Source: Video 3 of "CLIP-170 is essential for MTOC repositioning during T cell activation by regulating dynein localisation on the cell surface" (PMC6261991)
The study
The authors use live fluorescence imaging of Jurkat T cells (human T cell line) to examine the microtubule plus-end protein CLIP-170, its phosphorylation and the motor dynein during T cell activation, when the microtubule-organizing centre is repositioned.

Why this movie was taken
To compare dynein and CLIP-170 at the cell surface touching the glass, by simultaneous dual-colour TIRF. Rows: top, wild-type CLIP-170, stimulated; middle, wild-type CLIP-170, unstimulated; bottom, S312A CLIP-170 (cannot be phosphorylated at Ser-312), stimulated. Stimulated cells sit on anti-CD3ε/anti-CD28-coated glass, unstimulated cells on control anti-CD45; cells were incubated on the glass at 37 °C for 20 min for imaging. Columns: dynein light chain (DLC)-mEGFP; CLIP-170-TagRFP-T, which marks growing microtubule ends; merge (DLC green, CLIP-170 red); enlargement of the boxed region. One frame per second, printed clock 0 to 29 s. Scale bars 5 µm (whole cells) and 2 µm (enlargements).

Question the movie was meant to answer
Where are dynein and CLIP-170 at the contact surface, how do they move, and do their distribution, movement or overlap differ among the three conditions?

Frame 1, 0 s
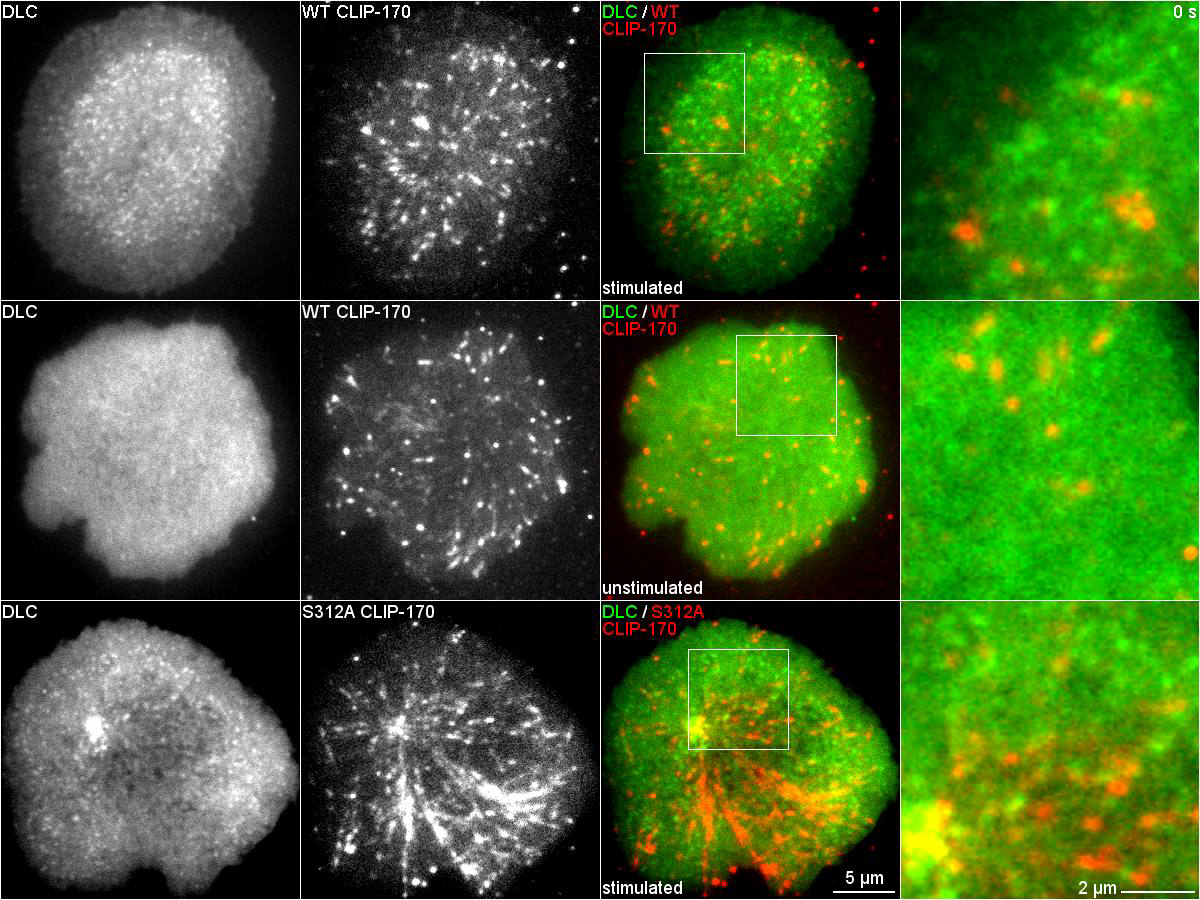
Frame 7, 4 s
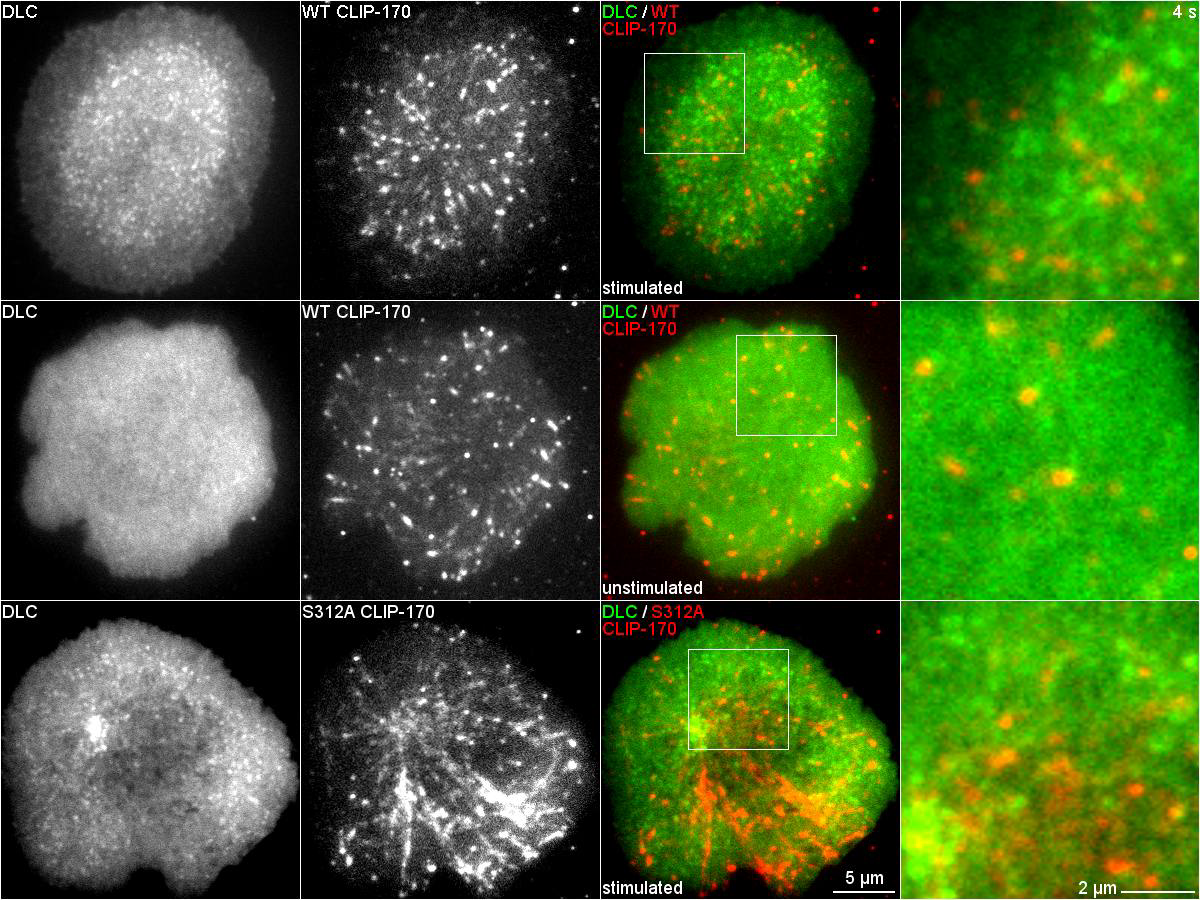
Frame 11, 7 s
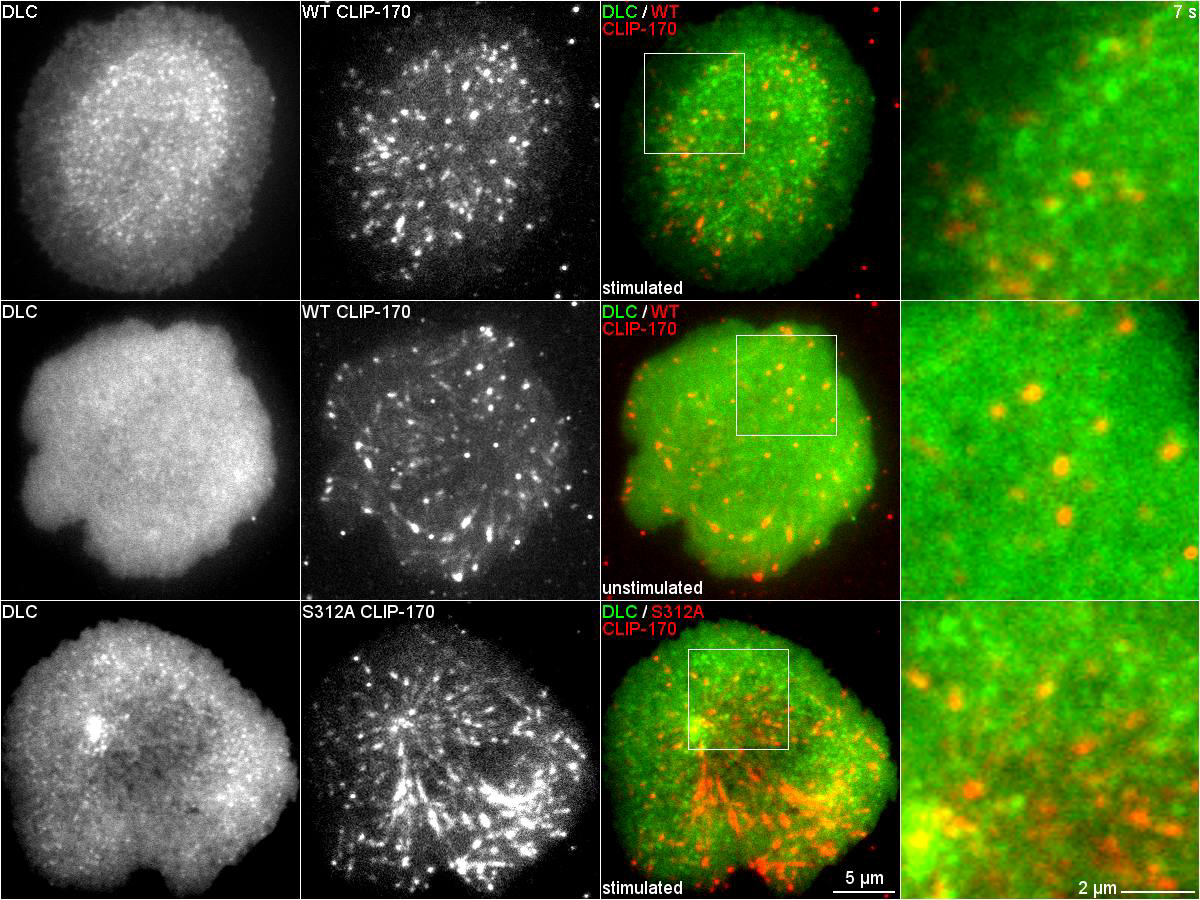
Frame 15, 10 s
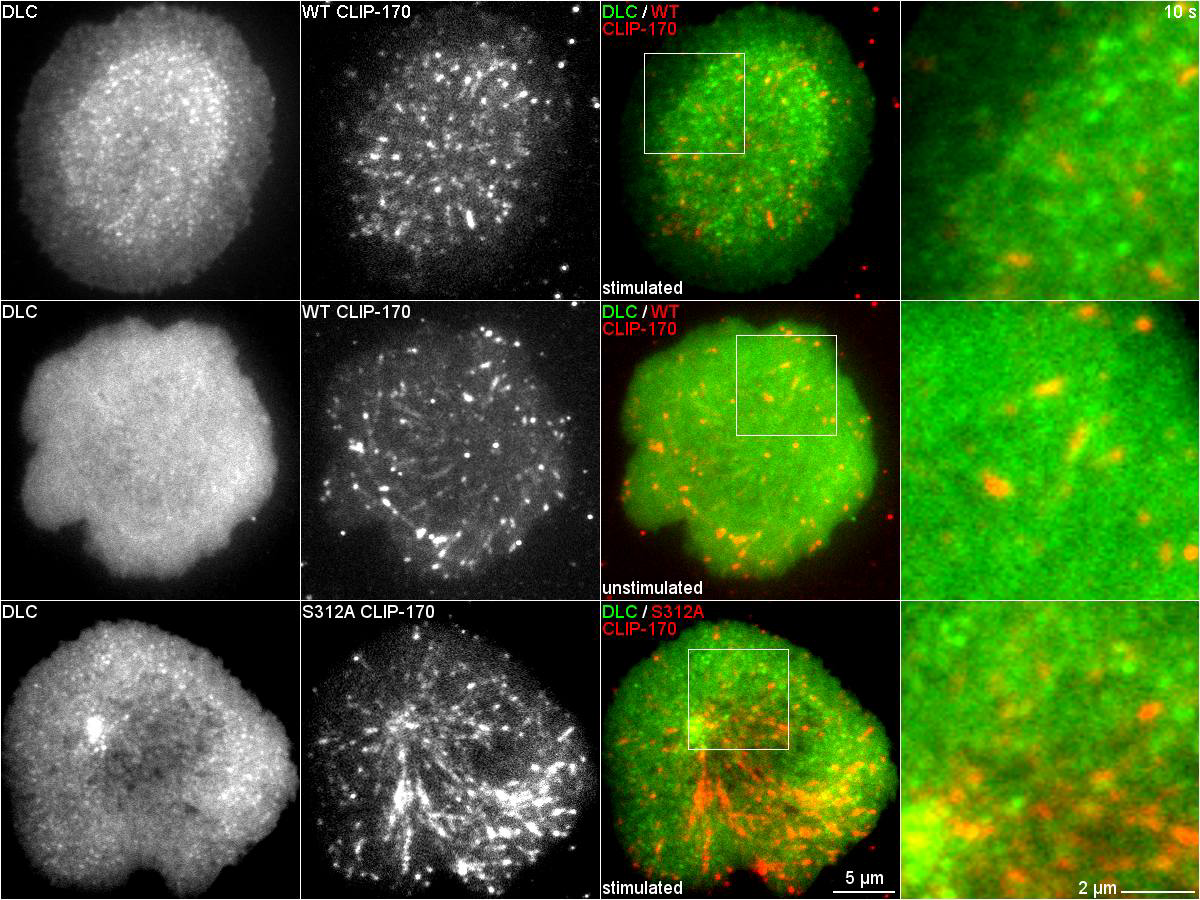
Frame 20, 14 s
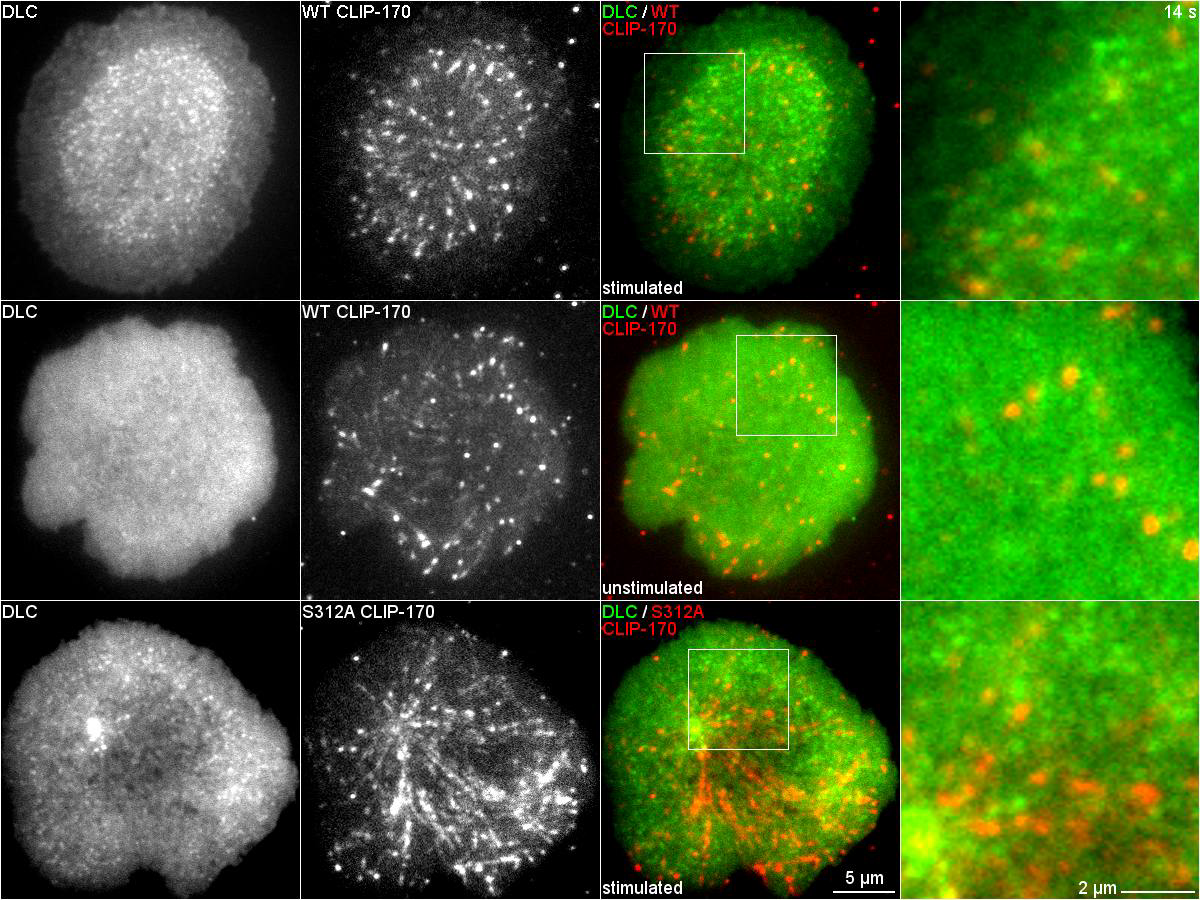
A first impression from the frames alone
The presumed MTOC stays off-centre facing a DLC-poor centre, with a DLC-rich flank on the far side. Seen: the focus does not visibly move in 29 s. The contact centre is DLC-poor though CLIP-170 tracks cross it, and DLC is high in the opposite flank, where tracks bend and bundle. Established: cortical dynein is thought to pull microtubules toward the contact. Inference: the pulling machinery may be misplaced at the flank or fail to reach the centre, leaving forces balanced with the MTOC off-centre. The cell may instead simply be shaped or adhered this way.

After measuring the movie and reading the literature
Off-centre hub and uneven dynein light chain
In one T cell expressing a non-phosphorylatable CLIP-170, the microtubule hub sits still and off-centre next to a zone with dimmer dynein light chain, with a brighter zone on the far side; whether this pattern holds the hub in place was not tested.

When a T cell meets a stimulating surface its microtubule hub normally moves to the middle of the contact, probably pulled by dynein anchored there. The bottom cell of this movie expresses CLIP-170 that cannot be phosphorylated at Ser-312. The first reader noticed an off-centre, still hub, weak dynein light chain (DLC) in the middle, and a bright far flank with bent bundles.

What could not be tested comes first. There is one S312A cell with DLC in all six movies, 29 s of it, with no perturbation and no membrane marker. Nothing here measures force.

The picture itself is real in that cell. The DLC focus matches the convergence of CLIP-170 tracks, lies 4.6 µm from the centroid and moves about 0.14 µm, although an injected drift at the published speed was readily detected. The flank is about twice as bright as the centre after correction for a rightward brightening shared by the other rows. The north side is nearly as bright.

Are dynein clusters, rather than haze, missing from the centre? With a threshold set by local noise, densities looked equal, but that favours the dim zone. At fixed brightness the centre has fewer clusters, 0.18 against 0.58 per µm² at threshold 15, while CLIP-170 comets are almost as bright there as in the flank. So DLC depletion is probably partly real, although clusters and haze dim together and optical effects may contribute. Over the paper's larger centre region the effect is small: 23-26% of clusters in 29% of the area, against 31-41% in 28% for the stimulated wild-type cell.

The hub position is less telling. By the paper's rule it is at 0.40-0.42, inside the 0.5 boundary. A wild-type stimulated cell in Video 5 sits at about 0.3, and two of two measured wild-type foci are nearly still too. Bundles and bright flank overlap more than chance, but their peaks are 2 µm apart.

The source paper holds the core: 28% of S312A cells centred against 79% in wild type, dynein 'not accumulated in the inner area' of this very cell, centre and periphery counts from five cells or more per data set, and a model in which central dynein pulls the hub. What remains is a bright flank opposite the hub in one irregular cell, not mentioned in the passages read. The force-balance reading is open but weak: bright flank dynein that dominated should draw the hub toward it (inference). Many S312A cells with an intermediate- or heavy-chain tag and a membrane marker would be needed before laser cutting.

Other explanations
1. Force balance: pulling dynein absent from the centre or gathered at the flank holds the MTOC off-centre (first reader), about 15%. FOR: haze and bright clusters both lower in the centre box, bundles overlap the bright flank above chance. AGAINST: peaks 2 µm apart; north side also bright; WT foci equally still; dominant flank pulling should draw the MTOC toward the flank (inference from asymmetric-dynein work in PMC7348834). Decisive tests (cutting, inhibition, time course) cannot be run here.
2. Membrane height, nucleus or organelles dimming the centre, about 25% as contributor. FOR: cluster and haze brightness fall together, contrast relative to background being equal; the CLIP low-percentile profile dips just east of the focus. AGAINST: comets there are nearly as bright as in the flank (51.7 against 55.3), diffuse red not lowest there. Comets may lie at another depth and saturate (6% of flank pixels).
3. Uneven excitation, about 30% as contributor, under 5% as sole cause. FOR: DLC in 3 of 3 Movie 3 cells and dynactin in Video 4 brighten rightward. AGAINST: 2-fold survives correction; Video 6 does not share it.
4. Bundles bent by geometry or slow S312A plus ends, independent of DLC, about 30% for the bundles. FOR: S312A comets are slower in the paper. Untested here.
5. Drift, bleaching, duplicates: excluded for a static map.

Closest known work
Nearest: PMC6261991 (source, opened): same cell, decentring and loss of central dynein enrichment. Left as new: only the bright far flank and its partial overlap with bundles, in 1 cell.
PMC6608937 (opened, passages): dynein recruited to the actin-cleared synaptic region; actin disruption impairs it and centrosome reorientation. TCR photoactivation, no CLIP-170 mutant.
PMC7817182 (opened, passages): KIF21B-knockout Jurkat cells overgrow microtubules and centrosome translocation is perturbed; simulations invoke an imbalance of dynein pulling. Same class of force explanation, different gene.
PMC7348834 (opened, passages): review stating that asymmetric dynein decentres asters; general principle.

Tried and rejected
- My first conclusion, that centre and flank have equal cluster density and only haze differs, is withdrawn: it came from a threshold set by local noise (1.91 centre, 2.90 flank), which favours the dim box, and from a counter that saturates. An earlier variance-scaled count (0.68 against 0.79/µm²) has the same weakness.
- Positive control for the count: it finds WT stimulated central enrichment (share up to 41% of clusters in 28% of area).
- Shared illumination: flank persists at about 2-fold after correction.
- Optical height: diffuse red inconclusive; comet brightness speaks against it as sole cause.
- Track-convergence search fails in the unstimulated row of Movie 3 (score 0.32; no visible aster), so not scored.
- Automatic scale-bar reading returned a panel border; about 61.6 px per 5 µm read from a check.
- Contours in a check are poor for Video 4 and unstimulated CLIP; Video 4 is cropped by its panel, so its gradient is weak evidence.
- Searches found no closer report; subscription papers not searchable.

